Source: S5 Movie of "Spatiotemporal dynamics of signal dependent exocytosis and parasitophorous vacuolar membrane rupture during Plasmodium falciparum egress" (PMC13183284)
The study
The authors film live P. falciparum schizonts, the late stage in which daughter parasites (merozoites) form inside a human red blood cell. The parasites sit in a vacuole bounded by the parasitophorous vacuolar membrane (PVM), and must leave both the vacuole and the red cell (egress). The authors follow release of egress-specific vesicles and the behaviour of the PVM.

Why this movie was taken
Earlier recordings had a frame every 30 s, too slow to time PVM changes; this one has a frame every 2 s. The line is PfEXP2-mRuby3/PMX-SEP: the PVM protein EXP2 carries red-fluorescent mRuby3, and the protease PMX carries a pH-sensitive GFP. Only a magenta signal, the colour used for EXP2-mRuby3 (PVM), is evident in the sample frames. Three panels side by side appear to be separate schizonts, each with its own clock, 00m00s to 13m21s. Related recordings began after washing out a reversible egress blocker (a PKG inhibitor); this is not stated for this file. Scale bar 5 µm.

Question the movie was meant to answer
How do the shape and integrity of the PVM change over time, how quickly, and where on the membrane?

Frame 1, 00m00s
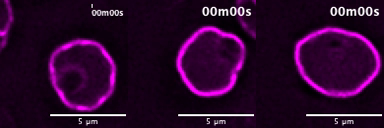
Each schizont is a late-stage parasite packed with merozoites and enclosed by two barriers, the PVM and, outside it, the red cell membrane, which carries no label here. EXP2 is a PVM pore protein. In growing parasites it passes small solutes and forms the membrane channel of the PTEX protein exporter, so EXP2-mRuby3 traces the vacuole boundary. In other work, the PVM first rounds up in a calcium-dependent step, and the kinase PKG triggers discharge of exonemes, vesicles carrying the protease SUB1, whose inhibitory propiece PMX destroys (PMC10128010). SUB1 then acts in the vacuole, and the PVM breaks before the red cell membrane opens. Frames 2 s apart should show how fast the PVM changes and where it first fails.

At this moment all three vacuoles appear sealed: EXP2 forms a continuous outline about 4–5.5 µm across, with no gap or fragments. The PVM still fits closely around its contents, as its gently lobed or angular contour suggests, probably because merozoites press against it. One schizont has a sharp indentation with weaker label, which could be a fold between underlying parasites; a single optical plane cannot exclude a small defect. The faint ring around a dark region in another is probably the food vacuole with its haemozoin, or an infolding of the PVM. No PMX-SEP signal is evident, so vesicle release cannot be judged.

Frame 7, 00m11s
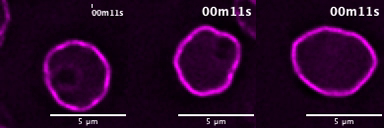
All three vacuoles stay sealed over these 11 s: EXP2-mRuby3 remains a continuous boundary of nearly the same size in each schizont, so PVM breakdown has not visibly begun. In the schizont with the sharp indentation, the PVM fold flattens gradually into a shallow dip with continuous label, while the lobes around the rest of the vacuole change little. This makes a fold more likely than the small defect I left open earlier.

The schizont with the inner ring loses more of its lobing, by about a third, without any gain in cross-section; the largest keeps its angular outline. This may be the first sign of the rounding known to precede rupture. Merozoites shifting beneath a flexible membrane or a small change in focal plane could do the same over so short a time, so the smoothing must continue to count.

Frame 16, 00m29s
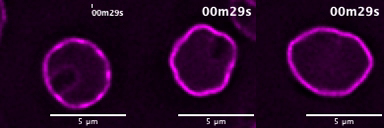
The three schizonts are still before PVM breakdown: EXP2-mRuby3 stays continuous around each vacuole, with no lasting gap and no clear change in size. They differ, however, in how their shape evolves. In the schizont whose fold had flattened, the PVM keeps its scalloped contour, with shallow dips between rounded bulges, and shows no net smoothing. This fits a slack membrane lying over merozoites.

In the schizont with the inner ring, the PVM keeps losing its lobes at constant cross-section, which makes gradual rounding more likely than chance flexing. The weak EXP2 border around its dark region changes between an open arc and a nearly closed loop within seconds. That suggests a mobile internal structure or one drifting through focus, still compatible with the food vacuole or a PVM infolding. Its PVM also carries brighter EXP2 patches that largely persist, perhaps local clustering or membrane tilt; the dimmer stretches between them remain labelled. The largest vacuole keeps its angular shape.

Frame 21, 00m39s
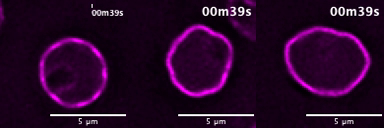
None of the three vacuoles has started to break down. EXP2-mRuby3 still forms an unbroken PVM around each, with no clear change in size. The scalloped schizont now begins to smooth: its lobes shallow by about a fifth in 10 s, although a dip remains near the dark interior patch. The schizont with the inner ring smooths further. Both changes are gradual and in one direction without swelling, so slow rounding explains them better than merozoites jostling beneath the membrane. The largest stays angular.

The interior also changes within seconds. A small dark patch appears just beneath the PVM of the largest schizont, is clearest at 33 s and is gone by 35 s, while the membrane beside it stays labelled. In the other two, the dark regions become less distinct, and the weak EXP2 border around one fades. Haemozoin or another unlabelled body moving through the optical plane could explain this, but these brief changes give no evidence of PVM failure.

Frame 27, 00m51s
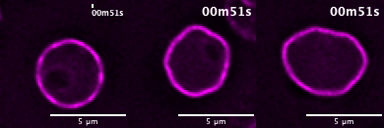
The schizont with the inner ring is probably completing the rounding stage of egress, while its PVM stays sealed. The last flattened sides and blunt corners of its EXP2-mRuby3 outline soften, and by 49–51 s the vacuole is nearly circular, with no measurable change in size (about 4.2–4.4 µm across). This ends a smoothing that has run almost continuously since the start, so it took most of a minute. Its EXP2 patches also even out somewhat, so at least part of that patchiness probably came from membrane angle or local folding rather than fixed clusters. A membrane coming under even tension, or merozoites no longer pressing on it, could produce this shape; a small focus shift could contribute.

The scalloped vacuole smooths more slowly and remains lobed, while a dark patch reappears beneath its PVM. The largest stays angular. Each schizont therefore rounds on its own schedule, and none shows a lasting gap.

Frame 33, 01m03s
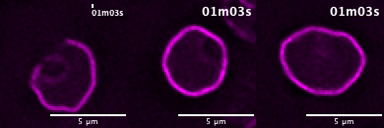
The schizont that had rounded now breaks its PVM, the first rupture in this movie. EXP2-mRuby3 still encloses a circular vacuole at 53 s; by 55 s one side is open by roughly 1.7 µm, near the dark internal region, so the breach formed within one 2 s interval. The gap reaches about 2.4 µm by 63 s. The rounding I treated cautiously was therefore probably a genuine pre-rupture stage.

The remaining PVM stays as one connected sheet, but becomes slack and angular, as expected if tension or internal pressure was released, letting it drape over the merozoites. One free edge looks broad and blurred at 57 s, perhaps curling or tilting. EXP2 signal drops abruptly; membrane tilt or loss of focus could explain this, so protein loss need not follow.

The faint inner ring persists beside the opening. No merozoite dispersal is evident, consistent with an intact red cell membrane, which is unlabelled. The other two vacuoles stay sealed.

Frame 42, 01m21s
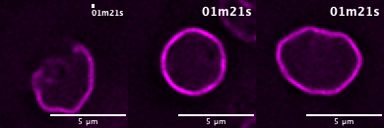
A second schizont, the one with the earlier scalloped outline, now completes its pre-rupture rounding. Between 63 and 81 s its PVM loses its remaining shallow dips and pointed end, until EXP2-mRuby3 traces an almost circular, still unbroken outline. The smoothing had been under way for about a minute but is faster here. The long axis shortens slightly while the width barely changes, so redistribution of the contents or more even membrane tension explains this better than swelling. The first schizont ruptured seconds after reaching a similar shape.

In the ruptured schizont, the PVM opening widens only modestly, from about 2.4 to 2.7 µm, far slower than the initial breach. From about 75 s one free edge bends inward into a small hook, and the opposite edge looks thicker and blurred, which suggests the torn membrane is beginning to curl. The rest stays a connected, angular sheet, with no fragments or merozoite dispersal. The largest vacuole remains sealed and angular.

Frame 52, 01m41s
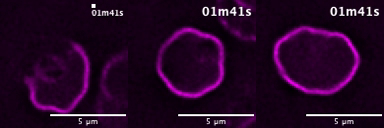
The second schizont has just lost PVM tension, and probably PVM integrity. Its near-circular outline persists through 99 s. By 101 s, within a single 2 s interval, the PVM is angular and dimpled, and EXP2-mRuby3 is about a fifth dimmer, most along one side. The first vacuole went slack and dim in the same way when it broke. No clear gap appears here, so a breach above or below the optical plane is my best guess. The width grows by about 0.2 µm, which fits a relaxed membrane draping over merozoites better than shrinkage of the vacuole. A focus shift is less likely given the abrupt change of shape, but an opening must be seen to confirm rupture.

In the first schizont, the torn edges move further apart. One hooked edge straightens and the other bends outward, so the inward curl I described has not progressed. The largest vacuole stays sealed and broadly angular.

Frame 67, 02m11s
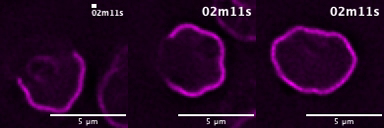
The second schizont now opens its PVM in view, confirming the rupture I could only suspect at 101 s. By 103 s a stretch of about 1.2 µm on the side that had dimmed has lost most of its EXP2-mRuby3. This stretch lengthens to about 2 µm by 115 s, and by 131 s two crisp free ends border an opening of nearly 3 µm. Weak label spans part of the stretch at first, and the widening contrasts with the first schizont's 2 s breach. The hole probably began just out of plane as the membrane went slack, and its retreating edge then swept through the section, although local membrane tilt could add to the dimming. The remaining PVM is scalloped, as if draped slackly over merozoites. A dark patch lies on the side opposite the opening for part of this time, so breakage need not occur beside such a region, as it did in the first schizont.

In the first schizont, one torn edge straightens and splays outward while the other recedes, giving a shallower cup with an opening of about 4 µm. The faint inner ring remains, and no merozoite dispersal is evident. The largest vacuole stays sealed and angular.

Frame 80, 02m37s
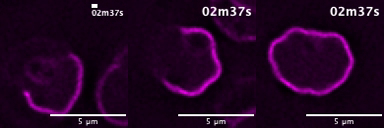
The torn PVM is now being drawn back along its free edges in both ruptured schizonts, far more slowly than it first broke. In the second, one edge stays nearly fixed while the other recedes by about 0.9 µm, mostly after 135 s, widening the opening from about 2.9 to 3.5 µm. The edges therefore retract unequally, perhaps because merozoites or local attachments hold one back. The receding edge shows no clear roll, so curling, sliding over the merozoites or movement out of plane all remain possible. The dark region opposite the opening becomes more distinct.

In the first schizont, one edge bends into a short hook around 143 s, then partly straightens as it recedes by about 1 µm. The gap stays near 4 µm because the whole cup is narrowing, so gap width alone now understates the retraction. The inner ring becomes fainter and less regular, perhaps shifting out of focus.

The largest vacuole remains sealed and gently lobed, without rounding.

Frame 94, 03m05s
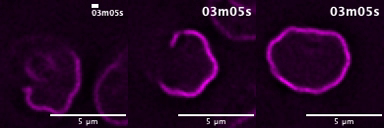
The second schizont's torn PVM now bends at its free edge, showing how flexible the released sheet is. The edge that had been receding pauses, dips slightly by 175 s, and by 181 s it ends in an inward hook about 0.9 µm long, dimmer at the bend. The hook appears within one 2 s interval. The opening narrows in this section from about 3.5 to 2.5 µm, but this is probably not resealing. The visible edge lengthens rather than simply folding, so a flap has probably swung into the optical plane, either as the start of a curl or pushed by moving merozoites. The opposite edge hardly moves.

In the first schizont, the PVM buckles along the side between its torn edges, consistent with a slack sheet settling over merozoites. It also dims, while a faint EXP2 contour becomes clearer across the open side. This may be membrane lying over merozoites or weak label at the red cell surface. The inner ring persists, and the contents have not dispersed.

The largest vacuole stays sealed, and its outline hardly changes, with corners and shallow dips still present; rounding is not yet evident.

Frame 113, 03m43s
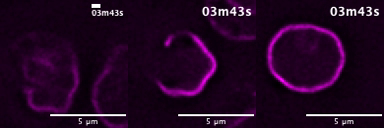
The largest schizont now goes through the rounding that preceded rupture in the other two, while its PVM stays sealed. Its corners and flattened sides soften steadily over 38 s, leaving an unbroken EXP2-mRuby3 outline that is smooth but still slightly oval. The long axis shortens from about 5.4 to 5.0 µm while the short axis grows by only about 0.1 µm, so the vacuole is changing shape rather than swelling. Merozoites pressing less on the membrane, or more even tension, could produce this. A dark region with a weak EXP2 border appears beneath the PVM around 211–217 s, then fades, probably an internal body crossing the optical plane.

In the second schizont, the hooked flap persists and swings slightly outward, and its bend dims, probably by tilting. The opening stays near 2.5 µm, so neither resealing nor steady curling is evident.

The first schizont's inner ring breaks up into irregular, diffuse signal as its PVM dims further. A faint EXP2 contour still encloses the contents beyond the torn edges, so they remain packed. Its neighbour also dims somewhat, so focus drift or bleaching may contribute.

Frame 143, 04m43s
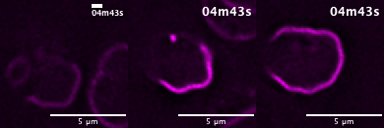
The largest schizont now breaks its PVM, so all three have gone from rounding to rupture. Its vacuole becomes almost perfectly circular, about 4.4 µm across, and stays sealed at 257 s. By 259 s a gap of about 1.6 µm has opened on one side, so the breach again forms within one 2 s interval; it widens only to about 2.2 µm by 283 s. The remaining sheet immediately flattens and dimples, as expected when tension is lost. The breach is away from the dark interior region, so that region does not consistently mark the weak point.

In the second schizont, the hooked flap shrinks to a bright EXP2-mRuby3 spot as the membrane joining it dims. It is probably a tight curl seen end-on, although a detached fragment is possible.

The first schizont rearranges sharply between about 261 and 269 s. The faint EXP2 haze and outer contour that had enclosed its contents fade, its cup shortens, and a 1.4 µm ring moves free beside the opening, probably the inner structure. Loss of the whole enclosed arrangement suggests that the red cell opened and merozoites left, about 3.5 min after PVM rupture, although neither is labelled. Other work found about 6 min on average (PMC11731718).

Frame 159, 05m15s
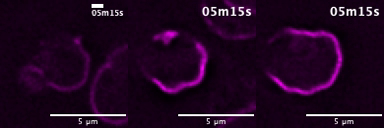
The second schizont's torn PVM is now gathering or unrolling at its detached-looking end. The compact EXP2-mRuby3 spot, about 0.4 µm across until 293 s, becomes a short bar by 299 s and an irregular, pointed patch about 1.7 µm wide by 315 s. A crumpled or curled flap turning into the optical plane explains this better than the small fragment I considered, though its connection to the main sheet remains unresolved. The opposite free edge bends slightly inward, so both ends are flexible while the opening persists.

The first schizont's PVM moves most. Its cup swings round by 297 s, its separate ring shifts to lie against one torn edge, and at 299 s a longer, looped edge and an isolated bright spot appear, then leave view within 6 s, leaving a small knob on the edge. Its neighbour barely moves, so this is local motion of the sheet. Such freedom fits a remnant no longer confined by a red cell, as its earlier collapse suggested, but departing merozoites or flow could be what moves it.

The largest schizont's gap hardly changes, but one free edge dims progressively, probably by tilting or early retraction.

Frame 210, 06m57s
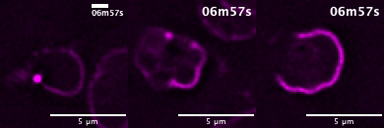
The second schizont's torn PVM now retracts again. From about 349 to 383 s the free edge opposite the compact EXP2-mRuby3 spot recedes by roughly 1.5–2 µm, then nearly stalls. The edge ends in a thickened knob, so the sheet is probably curling or bunching rather than just tilting. The irregular patch condenses back into a spot, consistent with a crumpled or curled flap. Where PVM is lost, faint signal outlines rounded dark bodies about 1 µm across, merozoite-sized and still clustered. A weak arc also appears outside the remaining PVM, separated from it by a dark space. Because it lies beyond the vacuole, it could be label at the red cell surface, in which case that membrane still encloses the cluster.

The first schizont's cup shrinks to a narrow oval, nearly closed in section at 383 s, while its ring swings away and back, intermittently bridged by EXP2 signal. By 417 s the ring has faded and a very bright spot sits at that junction, perhaps compacted membrane. What drives these movements is not visible.

The largest schizont's dim edge disappears except for a faint isolated spot and its other edge recedes slightly, favouring slow retraction.

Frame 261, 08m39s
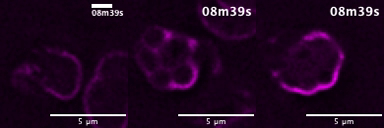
The largest schizont's torn PVM now goes slack and uneven after a long quiet period. Its curved sheet barely changes until about 485 s. By 503 s the side away from the opening becomes angular, with a dim stretch that deepens by 519 s, and EXP2-mRuby3 near one free edge is reduced to a spot. Merozoites pushing the sheet, or local tilt out of plane, could explain this. A second break is possible, but weak label still spans the dim stretch.

In the second schizont, the PVM between the knob and the remaining bright arc dims by about 451 s, leaving the arc as a cup around one merozoite-sized body. Several such bodies become more clearly outlined, with brighter spots at their junctions, perhaps remnants caught between merozoites. They stay clustered, and the weak outer arc persists beside them, so the red cell has probably not released them.

The first schizont's bright spot repeatedly spreads into a patch and compacts again, ending as crumpled, faint loops by 519 s, while its cup reopens. The compacted membrane I suggested was therefore reversible bunching, or a fold briefly seen edge-on.

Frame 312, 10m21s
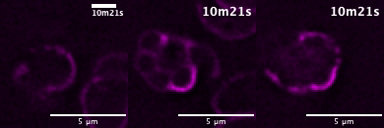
The largest schizont's torn PVM now breaks up optically into bright EXP2-mRuby3 segments separated by dim stretches. Most of this happens between 535 and 553 s: a gap of almost 1 µm appears in its curved wall, and a smaller one opens on the side that had already dimmed. The gaps then stay in place, so this is not flicker. By 621 s weak label bridges the larger gap again, which favours a buckled sheet dipping out of plane over true fragmentation, though small secondary tears remain possible at the other. One free edge condenses into a knob, then extends again, while the opposite edge splays outward.

In the first schizont, the diffuse patch compacts to a bright spot by 535–551 s and spreads again by 605 s, supporting reversible bunching. A clump gathers on the cup's edge from about 573 s, fades by 601 s and briefly re-forms at 617 s, so that edge bunches reversibly too. The cup becomes dimmer and patchy.

The second schizont barely changes: its merozoite-sized bodies stay clustered, one still cupped by PVM, while one junction spot fades. Slow membrane rearrangement thus continues minutes after rupture, without visible dispersal in the second or largest schizont.

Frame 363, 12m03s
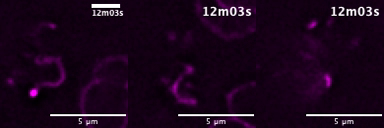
The two later-rupturing schizonts now probably complete egress: each loses its packed arrangement within seconds, as expected if the red cell membrane opens and merozoites escape. The largest still has a beaded, cup-like PVM at 657 s. By 661 s it has broken into a short bright sheet and scattered EXP2-mRuby3 pieces, later leaving a curved piece about 1 µm long. The second keeps its merozoite-sized bodies outlined until 669 s; by 673–675 s these outlines have gone. The weak arc outside its PVM vanishes in the same seconds, which supports opening of the red cell if that arc marks its surface. The remaining cup swings and collapses by 689 s into a crumpled remnant that opens into a small C. The nearby vacuole stays in view, so general focus loss is unlikely, though neither merozoites nor red cell membrane is labelled. This step follows PVM rupture by about 6.7 min in the largest and 9.5 min in the second.

The widely separated pieces show that the largest PVM truly fragments, so the buckling I favoured earlier was at most part of the story.

The first schizont, whose contents had probably left much earlier, shows no such collapse. Its patch compacts into a bright spot, its cup edge gathers into another by 655 s, and a separate arc appears by 689 s.

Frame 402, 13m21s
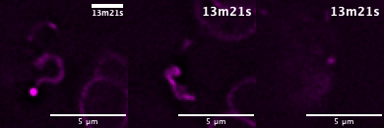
The vacuoles' membranes now persist only as PVM remnants, which curl, bunch and drift without resealing. The clearest change is in the second schizont. Its C-shaped sheet only wobbles until 787 s, then by 801 s one end has rolled into a thick hook about 1 µm across. Its merozoite-sized bodies do not return, so released membrane probably curls without their pushing, although unlabelled merozoites or flow could still move it. A separate EXP2-mRuby3 piece persists about 2 µm away, favouring fragmentation here too.

In the first schizont, the squarish cup relaxes into a smooth hook. The bright spot stays compact for the whole 78 s, joined to the hook by a thin tail, so this bunching no longer reverses as it did before.

The largest schizont's curved piece disappears by 735 s, leaving haze and small spots at changing positions, probably fragments drifting through focus rather than EXP2 being destroyed. The part of a neighbouring vacuole that is in view keeps a continuous PVM, so schizonts side by side need not break together.

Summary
Merozoites mature inside a vacuole within the red cell, so egress must break the PVM and then the red cell membrane. In other work, calcium, PKG signalling and SUB1 release drive these steps; none is visible here. EXP2-mRuby3 shows each PVM starting sealed and lobed or angular, then becoming nearly circular without swelling. The first schizont smoothed from the start of the movie and opened between 53 and 55 s. The second smoothed until about 81 s, went slack between 99 and 101 s, and showed a dim stretch at 103 s that was a clear opening by 131 s. The largest rounded from about 185 to 250 s and opened between 257 and 259 s. Each torn PVM became slack at once, and over minutes its edges retracted unevenly, hooked and bunched. The packed arrangement was then lost within seconds: at about 261–269 s in the first, 669–675 s in the second and 657–661 s in the largest, probably as the red cell opened. Curled or fragmented PVM remained at 801 s, while the visible part of a neighbouring PVM stayed continuous.

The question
The movie answers this partly: shape and timing clearly, location poorly. The PVM goes from lobed to round, opens on one side, turns slack, then retracts, curls and finally fragments. Rounding is gradual, taking roughly a minute; other work gives just under 2 min (PMC11731718). The nearly circular stage then lasts only some 5–20 s. Loss of tension takes at most 2 s in all three schizonts, and the first and largest show a gap of 1.5 µm or more in the same interval. The second probably broke just out of plane. Later retraction took minutes. Each PVM first opens at one visible site. The first lay near the dark internal region, but the others did not, so no consistent weak point emerges. One optical plane and three schizonts cannot establish where rupture starts. The frames at 1m03s, 2m37s, 4m43s, 6m57s and 12m03s show the sequence.

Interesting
First, the PVM rounds while its cross-section stays constant or shrinks slightly (by about 10% in the largest), then goes slack the moment it opens. This agrees with rounding without swelling in other work (PMC11731718) and suggests even tension before the break. I am confident of the sequence but not of its cause. Fast volumetric imaging with a membrane-tension probe could separate tension from released merozoite contacts.

Second, torn edges retract unequally, pause, and form hooks or bunches that sometimes reverse. Merozoites or local attachments may restrain the sheet, while membrane curvature makes it curl. The motion is clear, though tilting contributes, and the mechanism is a guess. *P. falciparum* egress does not need the merozoites' actinomyosin motor (PMC6030552), so passive curling deserves testing first, by labelling merozoite surfaces alongside the PVM in parasites lacking that motor.

Third, the delay from PVM rupture to loss of packing varied, about 3.5, 9.5 and 6.7 min in the first, second and largest schizonts, around the 6 min average reported elsewhere (PMC11731718). Red cell opening therefore seems to be timed separately, perhaps by SERA6 cutting the cytoskeletal protein β-spectrin (PMC8167364). In the second, a faint arc outside the PVM vanished with the merozoite outlines, but red cell opening is inferred, least surely in the first. A red cell membrane label, with and without the protease inhibitor E64, would test this.

